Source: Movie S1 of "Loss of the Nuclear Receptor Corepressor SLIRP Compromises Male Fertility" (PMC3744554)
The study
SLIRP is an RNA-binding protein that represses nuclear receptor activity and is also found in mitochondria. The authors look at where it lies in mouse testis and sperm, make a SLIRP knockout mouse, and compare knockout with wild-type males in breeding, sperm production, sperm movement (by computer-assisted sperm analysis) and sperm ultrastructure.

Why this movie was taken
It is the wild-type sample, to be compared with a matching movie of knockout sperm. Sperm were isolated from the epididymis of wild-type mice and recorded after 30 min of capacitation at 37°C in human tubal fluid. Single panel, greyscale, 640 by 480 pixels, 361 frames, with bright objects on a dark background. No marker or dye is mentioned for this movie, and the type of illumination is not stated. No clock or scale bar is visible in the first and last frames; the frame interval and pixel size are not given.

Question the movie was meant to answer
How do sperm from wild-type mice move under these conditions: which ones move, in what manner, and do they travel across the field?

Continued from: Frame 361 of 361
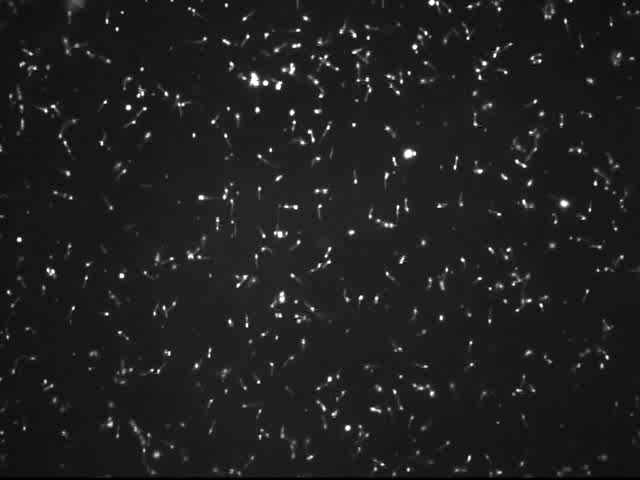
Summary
Dynein-driven bending of the flagellum, powered by ATP from glycolysis and mitochondria, is what moves these sperm. The preparation was mixed from the start. By frames 1–21 some sperm travelled past still neighbours, while others bent or swung in place. By frame 63 three kinds could be separated: progressive, active in place (one near the lower edge turned about a fixed point), and without visible beat. Swimmers advance with the head swinging from side to side, so their traced paths are about twice their net travel. Several apparent pivoting cells (frames 44–63, 125–148, 226–242) are swimmers meeting a still sperm, lingering beside or over it and, in most cases, passing on. Groups left of centre and beneath the large round body repeatedly gathered and dispersed (frames 103–361) because moving sperm crossed a framework of anchored ones; nothing shows agglutination. Encounters usually delayed swimmers without rousing still sperm, but one member of a V-shaped pair was displaced or replaced after being crowded (frames 204–242). The upper clump rocked, opened into lobes (frame 226), closed (frame 242) and wandered before ending close to a nearly stationary round cell, probably hauled by attached flagella. All three kinds persisted to frame 361, with no evident loss of motility.

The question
The movie answers this largely. Many wild-type sperm swim progressively on headings with no common direction. Some can be followed for long stretches: one enters at the edge and covers about 285 pixels, some 45% of the field width (frames 51–304); another passes the large round body and covers about 210 pixels (1–133); a third swims about 200 pixels and leaves the field (204–339). Travel across large parts of the field is therefore shown, though no single track spans it all. Roughly half of the bright spots (51–55%) stay in place over 21-frame windows, with little change through the movie. This is a share of spots, not cells, since a swimmer often shows as two. In the companion knockout movie the same count gives 69–74%, which agrees with less travel there, but it is one denser sample of each genotype. Absolute speed and hyperactivation cannot be determined without a frame interval, scale and resolved whole-flagellum waveforms.

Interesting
First, the upper clump moves to and fro and opens reversibly (frames 103, 183, 226–242, 279, 361) while nearby cells barely move. Loosely joined sperm may pull against one another. I am fairly confident of the movement, less of its cause. High-speed imaging with labelled heads and flagella, before and after blocking motility, would test it.

Second, most motionless sperm keep their place despite close encounters (103, 320–343); the changed V-shaped pair (204–242) is an exception. They may be dead, quiescent or adhered; the persistence is clear, the cause unknown. Viability dye, a non-stick chamber and a cAMP analogue could distinguish these.

Third, evenly spaced rows and arcs of spots (299–361) resolve into fixed sperm lined up with passing swimmers, each swimmer often doubled by a second bright spot, probably a bend of its flagellum. One fast sperm recorded repeatedly is unlikely, because swimmers advance much less per frame than the spots are apart. Still cells may thus act as obstacles that redirect swimmers. Recording a sparse sample on a non-stick surface would show whether paths straighten without them.

